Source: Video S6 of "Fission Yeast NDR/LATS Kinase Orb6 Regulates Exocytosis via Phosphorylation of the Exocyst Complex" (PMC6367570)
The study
The authors use Schizosaccharomyces pombe carrying orb6-as2, an analog-sensitive Orb6 that is inhibited by the drug 3-BrB-PP1, to ask what this kinase does in polarized growth and membrane trafficking, and whether the Cdc42 activator Gef1 is involved.

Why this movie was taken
It combines actin depolymerization by latrunculin A (LatA, 50 µM), used to block endocytosis, with Orb6 inhibition. Left panel: orb6-as2 cells; right panel: gef1Δ orb6-as2 cells (no Gef1). Both express mCherry-tagged Bgs4, a multipass transmembrane beta-glucan synthase subunit needed for cell wall synthesis at growth sites; contrast is inverted, so dark means more signal. LatA was added 10 min before imaging; the label "+ 3-BrB-PP1" marks frames after inhibitor addition. Spinning-disk maximum projections of 11 Z sections (0.7 µm steps), 4 min apart, 140 min in total, 25°C. The left panel contains a slight focus adjustment. Scale is not stated for the movie; some displayed frames may be repeats.

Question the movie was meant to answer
When actin is depolymerized first, does the distribution of Bgs4 in the cells change after Orb6 is inhibited, and do the two strains differ?

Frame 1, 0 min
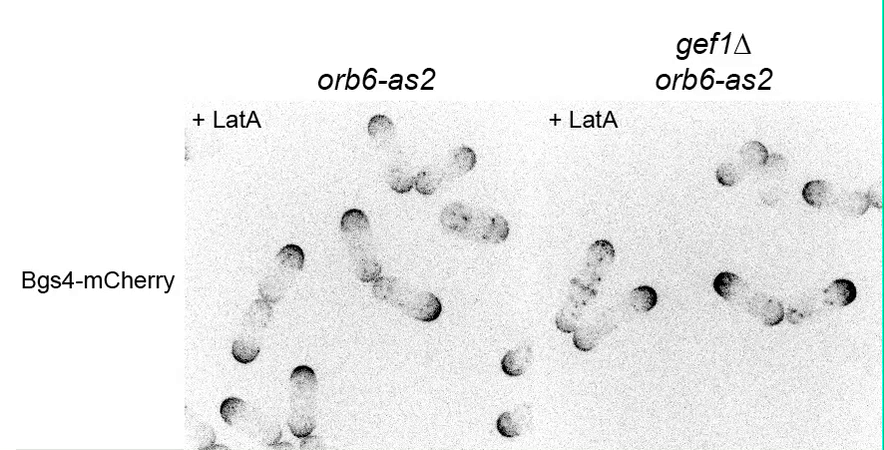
Fission yeast cells grow by extending their tips, where active Cdc42 helps direct exocytosis and Bgs4 builds the beta-glucan that holds the wall against turgor. As a multipass membrane protein, Bgs4 reaches the surface only in vesicles, so Bgs4-mCherry reports where the cell has delivered and kept synthase. Its tip enrichment normally reflects a balance between delivery along actin cables or by exocyst-dependent tethering, and retrieval by actin-patch endocytosis. Orb6 is known from other work to keep Gef1 off the cell sides, which restricts Cdc42 activation to the tips.

LatA has been present for about 10 min and should have stopped both cable transport and endocytosis, but Orb6 is still active because no inhibitor has been added. In both strains Bgs4 still caps the tips, and the flanks are nearly empty. Many cells lie in pairs with the strongest caps at the outer ends and weaker signal where they meet, as expected of recently divided sisters that resume growth at their old ends. A few cells hold internal puncta, probably Bgs4-carrying vesicles or endomembranes. Ten minutes of LatA has therefore not erased polarity, with or without Gef1. The test is whether Orb6 inhibition now redistributes Bgs4, and whether that needs Gef1.

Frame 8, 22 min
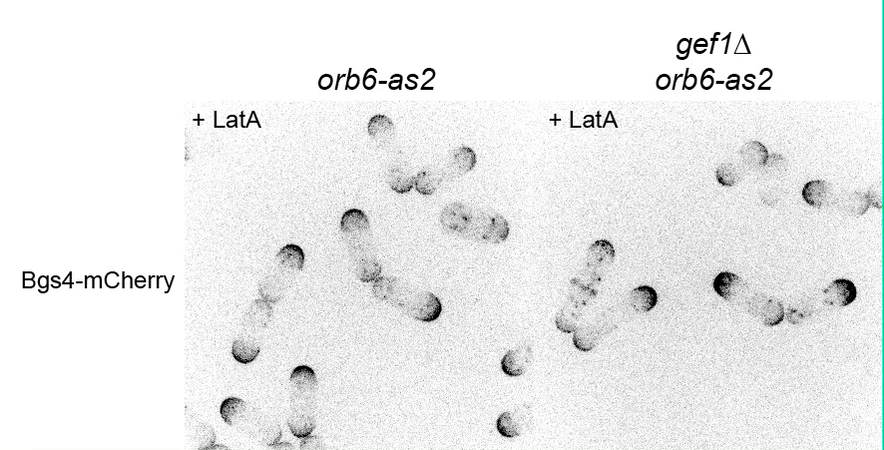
The cells cannot show any change here, because both strains are displayed as the same pre-inhibitor image throughout: every cap, pale flank and internal spot is identical. Endomembrane carriers would shift over 22 min even without actin cables, so this interval says nothing about how long the caps last under LatA. At the stated 4-min spacing, the distinct images that follow would fill the whole 140 min only if this image is time zero, so later times on the labels overstate the time spent under treatment early on.

What the cells do show is still the starting state, with actin disrupted and Orb6 active. Bgs4 remains polarized in both strains, so Gef1 is not needed for the tip caps seen here. The caps could persist because exocyst-dependent delivery continues, or because synthase already at the tips is neither internalized nor quick to diffuse away; this view cannot separate the two.

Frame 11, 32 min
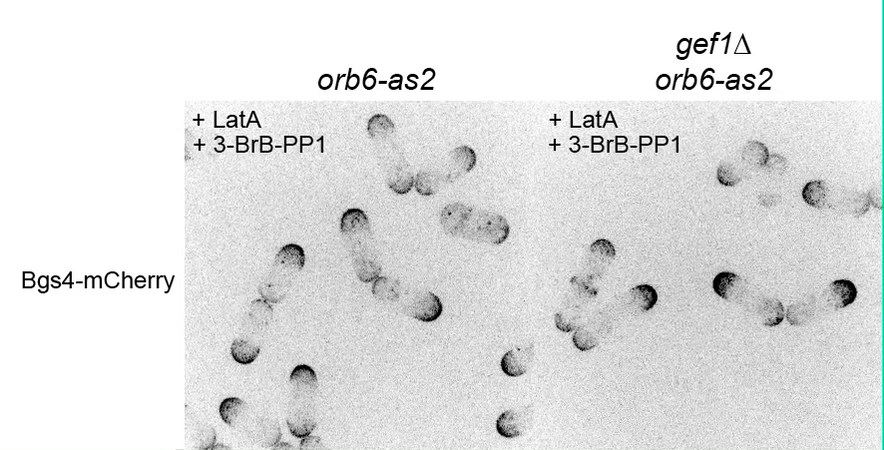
Orb6 is now being inhibited, since 3-BrB-PP1 was added during this interval, but both strains keep their synthase at the outer tips, with weaker signal where sisters meet and pale flanks. By the 4-min spacing this is probably only about 4 min after the starting image, so it is an early look and not a test of a long treatment. In this study's companion movie without LatA, Orb6 inhibition strips Bgs4 from the tips of both orb6-as2 and gef1Δ cells within a few frames and leaves scattered puncta. The main question is therefore whether the caps survive when endocytosis is blocked; synthase newly inserted at the sides would be a second, separate effect.

The internal puncta have rearranged: some orb6-as2 cells show spots in new places, several spots in gef1Δ cells have faded, and scattered mid-cell spots in one gef1Δ cell are drawing toward a stripe. Bgs4 compartments thus still move without actin. The display contrast also changed when the inhibitor frames began, so faint flank signal cannot be compared directly with the starting image.

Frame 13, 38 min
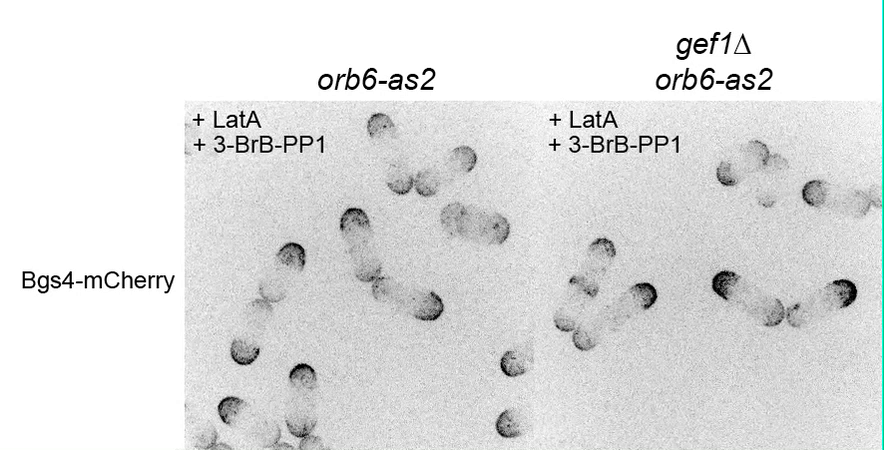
Orb6-inhibited cells keep their tip caps in both strains, which is the result that matters so far. By the 4-min spacing about 12 min have passed, long enough for cells without LatA in the companion movie to lose most tip Bgs4, yet here the caps have dimmed only slightly. Actin-dependent endocytosis is therefore probably what removes Bgs4 from the tips when Orb6 is off, and it does so with or without Gef1. Persistent caps do not show that delivery to the tips continues, because a pool that cannot be internalized would stay without any new vesicles. The flanks show no sustained rise, and the cells have not visibly lengthened or widened.

The intracellular pool is more dynamic. The sharp puncta in one isolated orb6-as2 cell have largely faded into diffuse signal, and small spots beneath other caps come and go. These are probably Bgs4 carriers that move, fuse or disperse without actin cables, although a focus shift could contribute. In one gef1Δ cell, Bgs4 now forms a narrow stripe across the middle, probably a division site.

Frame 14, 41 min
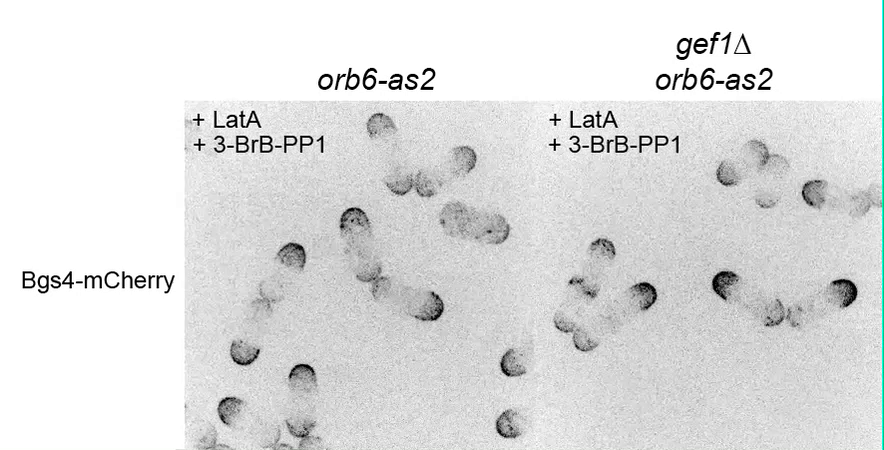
Neither strain has yet redistributed its synthase. Bgs4 still caps the outer tips, stays weaker where sisters meet and shows no lasting rise along the flanks, and the gef1Δ cell keeps its mid-cell band. With retrieval blocked, Bgs4 inserted at the sides should accumulate rather than be cleared, so its absence suggests that little ectopic delivery has occurred so far, with or without Gef1.

The isolated orb6-as2 cell, whose Bgs4 is more diffuse than in its neighbours, again holds a compact spot near one end, close to where a blurred one lay before, and a fainter spot near the other. The earlier fading there was therefore probably carriers moving or drifting out of focus rather than lasting dispersal. Small spots beneath other caps also change, so endomembranes remain mobile without actin, but this shows neither where they fuse nor any effect of Orb6 loss.

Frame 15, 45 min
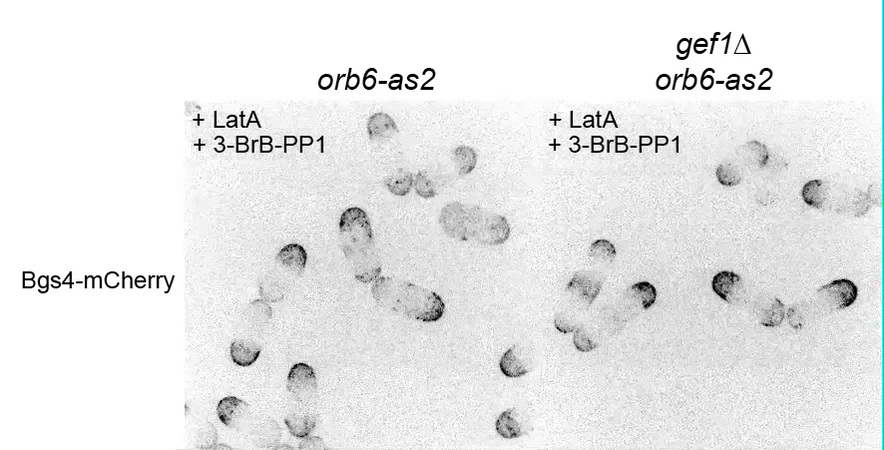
The synthase still sits mainly at the tips in both strains, but the pair of orb6-as2 sisters now shows small Bgs4 spots extending behind the caps and along parts of the cell body. This could be the first ectopic delivery expected if Orb6 loss frees Gef1 to activate Cdc42 at the sides. It could equally be mobile internal carriers, which a projection overlays on the flanks, or a focus and contrast change, so it counts only if it persists and builds up. The isolated orb6-as2 cell has again lost its compact spots, consistent with moving endomembranes.

In the gef1Δ cell with the mid-cell band, Bgs4 has spread from a narrow stripe into a broader, fainter zone. If this is a division site, LatA would have removed the actin ring that normally focuses synthase there, so the pool may be loosening locally. The other gef1Δ caps are unchanged, with clear flanks.

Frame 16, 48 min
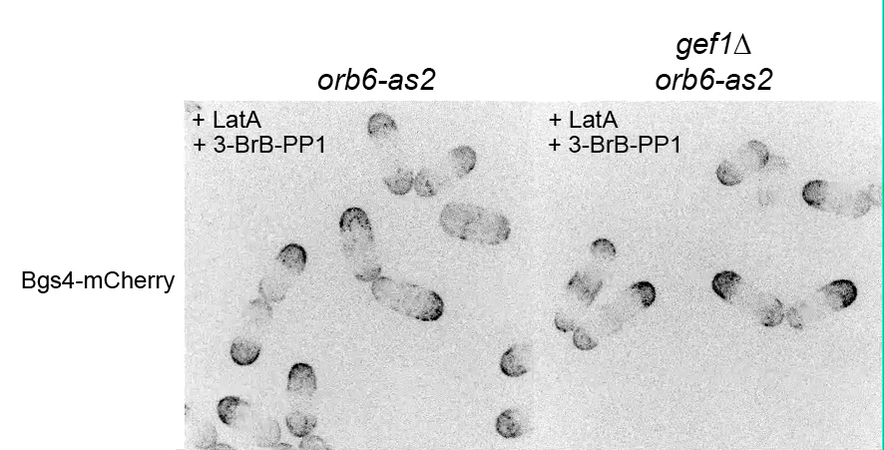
Orb6-inhibited cells still hold most of their synthase at the tips in both strains, and the possible side signal seen at 45 min has only partly lasted. In the upper orb6-as2 sister, the spots scattered through the cell body have largely gone, leaving a cap with a few spots just behind it. Those were therefore more likely mobile carriers than Bgs4 inserted in the flank membrane, which could not be retrieved while endocytosis is blocked. Its sister keeps a weak outline along parts of both sides, and the isolated cell has a faint outline around much of its body, so some Bgs4 may now be in the lateral membrane.

In the gef1Δ cell, the mid-cell zone stays as broad as at 45 min, about a fifth of the cell's length against roughly a tenth at 41 min, with its strongest signal along the two cell edges. That edge signal fits synthase in the plasma membrane around the cell, so the spreading away from a narrow stripe was not a flicker. The other gef1Δ caps and flanks are little changed. Because side signal and band spreading began together in both strains, a shared cause such as LatA itself, or an optical change, is as plausible as Gef1.

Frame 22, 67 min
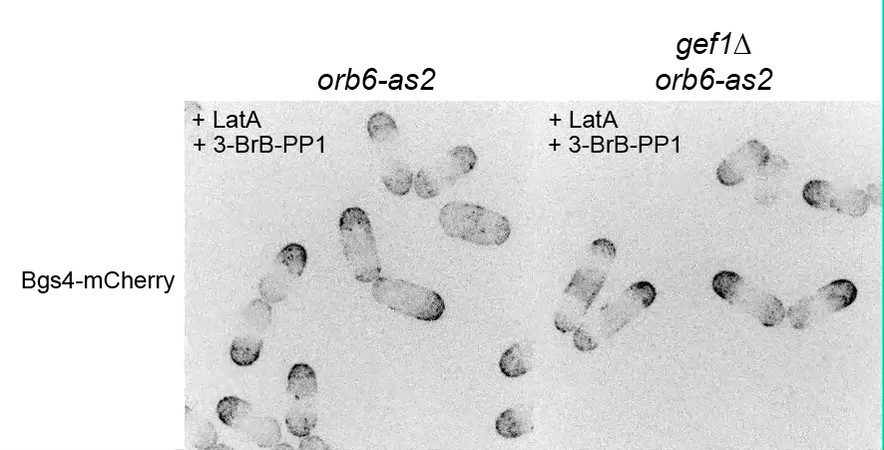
Both strains now carry Bgs4 along the sides of some cells, while most of the synthase stays in the tip caps. In the connected orb6-as2 sisters, an outline on both flanks is already present by about 51 min and then holds, and the isolated cell gains a similar faint rim. A persistent rim fits synthase in the plasma membrane, which the cell cannot retrieve without endocytosis. In gef1Δ, the neighbour of the banded cell builds a rim gradually along one flank, to nearly twice its level at 41 min, so side signal does not require Gef1. Slow exocytosis or spreading from existing pools could supply it. LatA alone is another possible cause: in other work it activates the stress kinase Sty1 and moves active Cdc42 from the tips to patches on the sides [PMC5106388].

The response is uneven in both strains, since the other orb6-as2 pair and much of one gef1Δ pair keep pale middles. The gef1Δ mid-cell zone keeps widening, to about a quarter of the cell's length, while its total signal changes little, as expected if retained synthase spreads along the membrane. A compact spot has also appeared behind the cap of one lower orb6-as2 cell.

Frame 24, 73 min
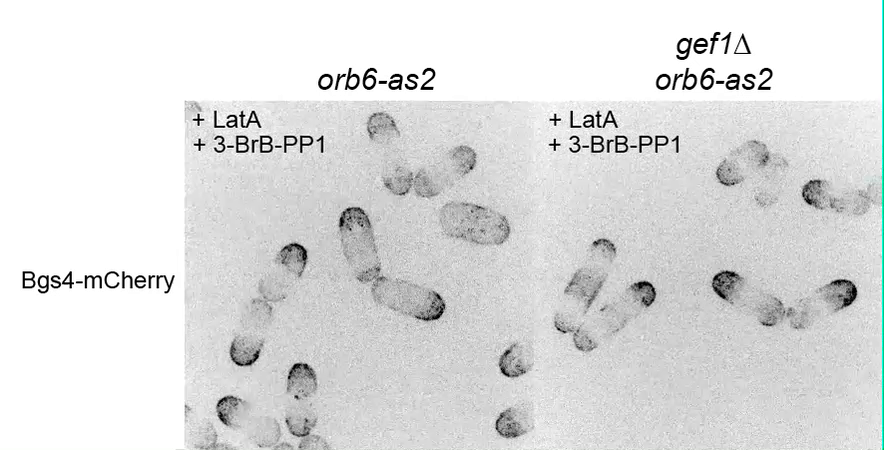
The lateral Bgs4 pool in the orb6-as2 sisters holds but does not visibly grow, so any delivery to these flanks is slow or has stopped. A thin outline still runs along both flanks to the inner ends, while spots beneath the caps and in the isolated cell keep rearranging. This contrast supports a retained surface pool alongside mobile internal carriers. The compact spot behind one lower orb6-as2 cap also stays and grows denser, so it is not a passing vesicle.

The upper sister's cap still ends rather abruptly, and its faint rim shows no obvious gradient away from it. Simple spreading from the tip should produce a smoother decline, so local insertion at the sides remains possible. The gef1Δ mid-cell zone weakens that argument, because it continues to widen without a lasting gain in total signal, which suggests that Bgs4 can spread along the membrane in some places.

The gef1Δ cells retain their caps, and the neighbour of the banded cell keeps its side outline. No strain difference has emerged, and neither strain visibly elongates.

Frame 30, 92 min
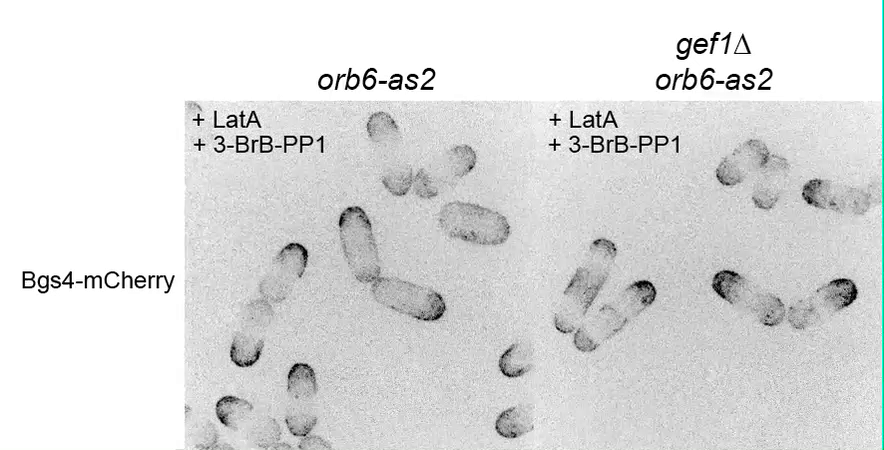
The orb6-as2 cells still keep most of their synthase at the tips, with a weak lateral pool that persists rather than clearly growing. From 73 to 89 min their caps and rims hold while the spots within them rearrange, and the compact spot behind one lower cap remains. By 92 min several caps, even in cells with clear flanks, have abruptly become hollow crescents, while the isolated cell's spots and that compact spot have nearly vanished. So rapid a change across the panel is probably the focus adjustment dropping part of the cells' depth, not Bgs4 leaving the tips or a compartment dispersing. The sisters' flank outlines remain, and look crisper, though their apparent gain cannot be read as new insertion.

The gef1Δ cells retain dense caps, and the mid-cell zone now spans about 30% of the cell's length. One pair keeps mostly pale flanks, but the outline beside the banded cell has continued to strengthen and approaches that of the orb6-as2 sisters, while a faint arc crosses that cell's middle. Lateral Bgs4 therefore occurs in some cells of both strains, and the movie gives no sign that it depends on Gef1.

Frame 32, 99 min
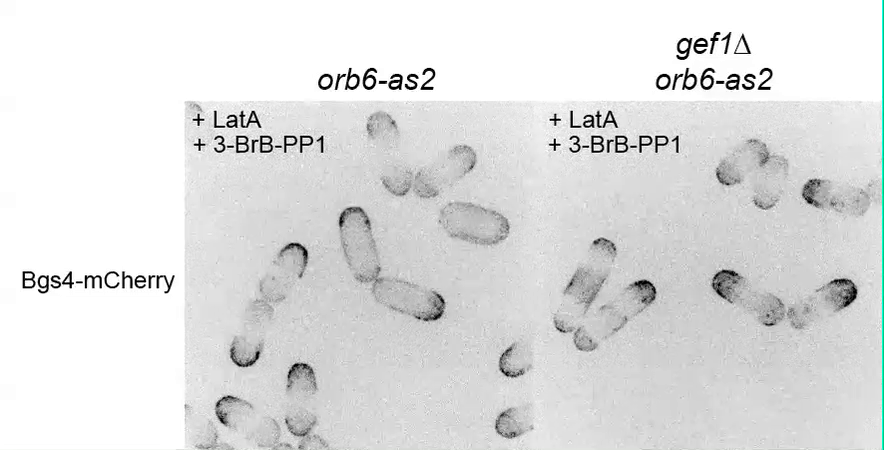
The Orb6-inhibited cells add little visible synthase over this interval, but the surface pool already present is retained. In the orb6-as2 sisters, a thin Bgs4 rim follows both flanks back to the inner ends. The isolated cell shows a nearly continuous outline with little cap and few internal spots, so its Bgs4 is probably mostly spread around the plasma membrane. The rims look clean partly because the focus still excludes signal above or below them, so I do not read that as fresh insertion.

The left orb6-as2 pair still has clear flank regions. Its upper cell's cap extends farther down one side yet stops abruptly, and that edge holds throughout, so synthase spreads slowly there. The gef1Δ mid-cell zone, which broadened earlier, shows that this is not true of every pool, so slow spreading cannot be used to prove local exocytosis at the rims.

The gef1Δ cells keep their caps and mid-cell zone. One pair remains mostly pale between its ends, but the outline beside the banded cell is about as strong as the orb6-as2 rims. Both strains therefore contain cells with and without lateral Bgs4.

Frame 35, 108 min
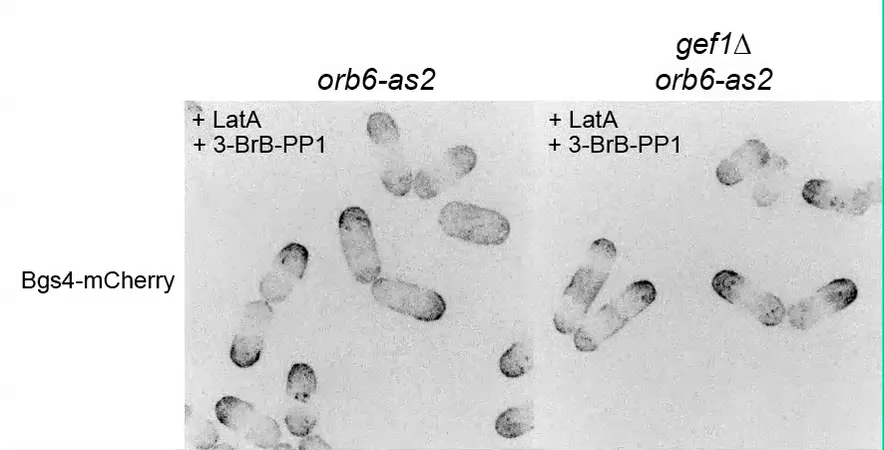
The Orb6-inhibited cells keep both synthase pools, and what changes is mainly how much of each cell is captured. Between 102 and 105 min, several hollow orb6-as2 caps fill in together, supporting the earlier reading that focus had removed part of the cells' depth, not that Bgs4 had left. With that depth back, the isolated cell shows weak signal over its whole body and little cap, as expected if its Bgs4 is spread around the plasma membrane. The left pair still has clear middles, so synthase remains confined there, and its one-sided cap edge has not advanced. The sisters keep their flank rims without clear gain.

The dense spots behind one lower orb6-as2 cap come back into view in the place they held before the focus change, now somewhat stronger. They are probably clustered Bgs4 carriers that have not fused, and they have been building since about 67 min. A row of smaller spots behind one upper gef1Δ cap suggests that such clustering does not need Gef1.

The gef1Δ caps, mid-cell zone and outline beside the banded cell persist. One upper gef1Δ cell fades back to the weak signal it had before about 92 min, so its brighter spell was probably a slight focus shift and not a change in its synthase.

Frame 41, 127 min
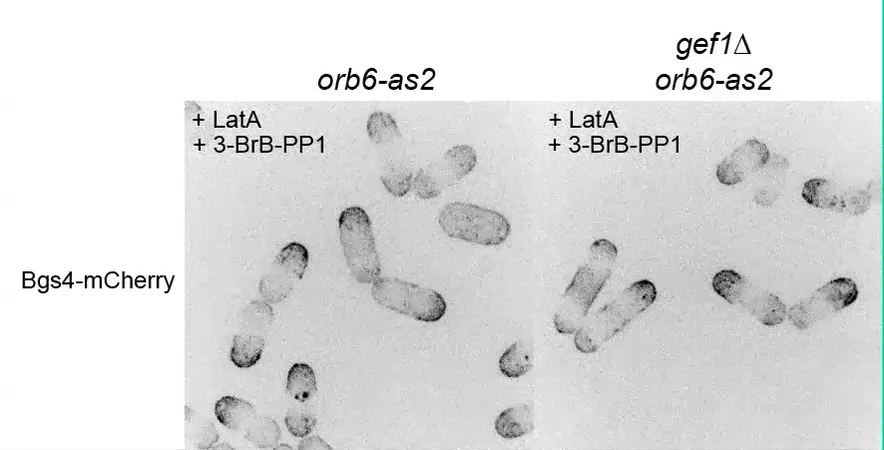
The Orb6-inhibited cells mostly hold the synthase where it already was, as expected when Bgs4 cannot be internalized. In orb6-as2, the sisters keep rims along both flanks and the isolated cell stays outlined with almost no cap. The left pair's middles remain pale compared with its caps, so the redistribution is still uneven after about two hours of inhibition, judged from the 4-min spacing.

The gef1Δ caps stay dense, and one pair keeps mostly pale middles. Beside the banded cell, the neighbour's outline along one flank now matches the orb6-as2 rims, with weaker signal on the other flank, and its faint mid-body patch evens out into speckled signal. Lateral Bgs4 can therefore build up without Gef1, perhaps through residual Scd1-driven Cdc42 activity, undirected fusion or spreading in the membrane.

The dense spots behind one lower orb6-as2 cap grow stronger still, and an upper gef1Δ cell keeps its own row of spots. Both have outlasted any passing vesicle, which supports stalled endomembrane clusters forming in either strain, while smaller spots elsewhere still shift.

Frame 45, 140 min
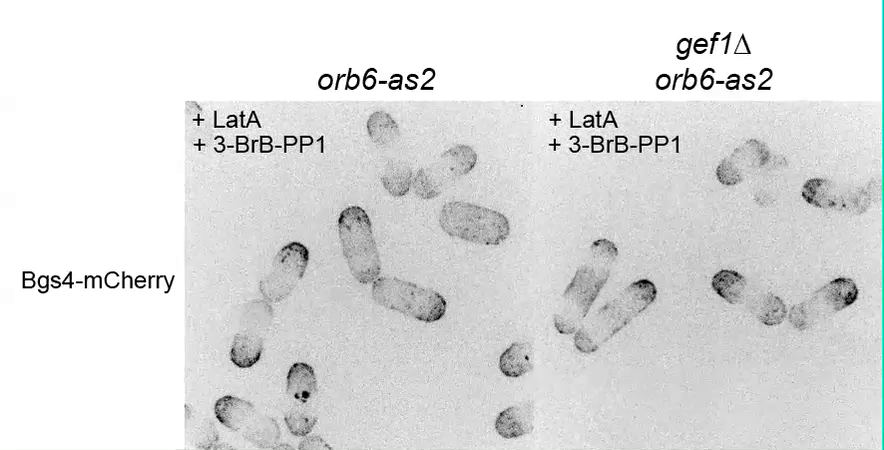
The Orb6-inhibited cells end the recording with their tip caps still in place in both strains, at very roughly three quarters of their early signal in most cells. Part of that loss may be bleaching. In this study's companion movie without LatA, Orb6 inhibition emptied the tips of both strains within minutes, so the retained caps argue that endocytosis, and not diffusion, normally removes Bgs4 when Orb6 is off. They do not show whether exocytosis to the tips continues, and the cells do not visibly elongate.

Side signal also lasts to the end, but it does not separate the strains. The orb6-as2 sisters keep rims on both flanks and the isolated cell remains almost evenly labelled, while the left pair has pale middles. In gef1Δ, the neighbour of the banded cell has a rim as strong as the sisters', the mid-cell zone remains about a third of its cell's length, and one pair stays mostly pale. A model in which freed Gef1 drives exocytosis at the sides is therefore not supported here. LatA stress or slow spreading could explain the rims, and without a LatA-only comparison they cannot be assigned to Orb6 loss.

The dense spots behind one lower orb6-as2 cap and one upper gef1Δ cap persist without dispersing, as expected of stalled endomembrane compartments.

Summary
Fission yeast inserts Bgs4 by exocytosis and retrieves it by actin-dependent endocytosis. With LatA present and Orb6 active, both strains held Bgs4 in tip caps with pale flanks; the labels from 0 to 22 min show one held image, and the 4-min spacing makes that image time zero, so 32 min on the labels is really about 4 min. After Orb6 inhibition the caps stayed in both strains to the end, at roughly 76–87% of their early signal in the orb6-as2 cells and 57–74% in the gef1Δ cells, part of which may be bleaching. From 45–51 min some cells also gained Bgs4 along their sides: the connected orb6-as2 sisters and later the isolated cell, and, more gradually, a gef1Δ cell beside the banded one. Those rims lasted and ended equally strong. Other cells of both strains kept pale middles. A mid-cell stripe in one gef1Δ cell widened, and dense spots collected behind one cap in each strain. Neither strain visibly elongated.

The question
Mostly no: when actin is depolymerized first, Bgs4 stays largely at the tips after Orb6 inhibition, and the two strains do not clearly differ. In the study's companion movie without LatA, the same inhibition strips Bgs4 from the tips of both strains within a few frames. Tip loss after Orb6 inhibition therefore appears to need actin, probably through endocytosis, and does not need Gef1. The simplest reading is that inhibited cells stop replacing internalized Bgs4; retained caps here are consistent with this but do not measure exocytosis. Side rims are a smaller, uneven change seen with and without Gef1. LatA itself can move active Cdc42 to cell sides through Sty1 [PMC5106388], and there is no LatA-only time course, so the rims cannot be credited to Orb6 loss. Few cells, focus changes around 92–102 min and a contrast change at inhibitor addition limit finer comparison.

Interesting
1. In one gef1Δ cell, the mid-cell stripe widens from about a tenth of the cell's length (41 min) to a fifth (45 min) and a third (108 min), while its total signal is nearly flat after 45 min. Synthase may spread in the membrane once no actin ring confines it. Confidence is moderate, from one cell; photobleaching the zone would separate spreading from new delivery.

2. Some caps end abruptly, and one lopsided orb6-as2 edge holds from 99 to 108 min, although the stripe above spreads. Bgs4 mobility may differ between tips, where it could be anchored to wall polymer, and the middle. I am fairly confident about the persistence, not the cause. FRAP with and without wall digestion would test it.

3. Dense spots appear behind one lower orb6-as2 cap at about 67 min, vanish only during the focus change, and grow to 140 min; a gef1Δ cell gains a similar row. They may be Golgi or endosomal carriers that cannot fuse after Orb6 loss, or a LatA stress response. Confidence in the cause is low; Golgi, endosome and exocyst markers with LatA-only controls would distinguish these.

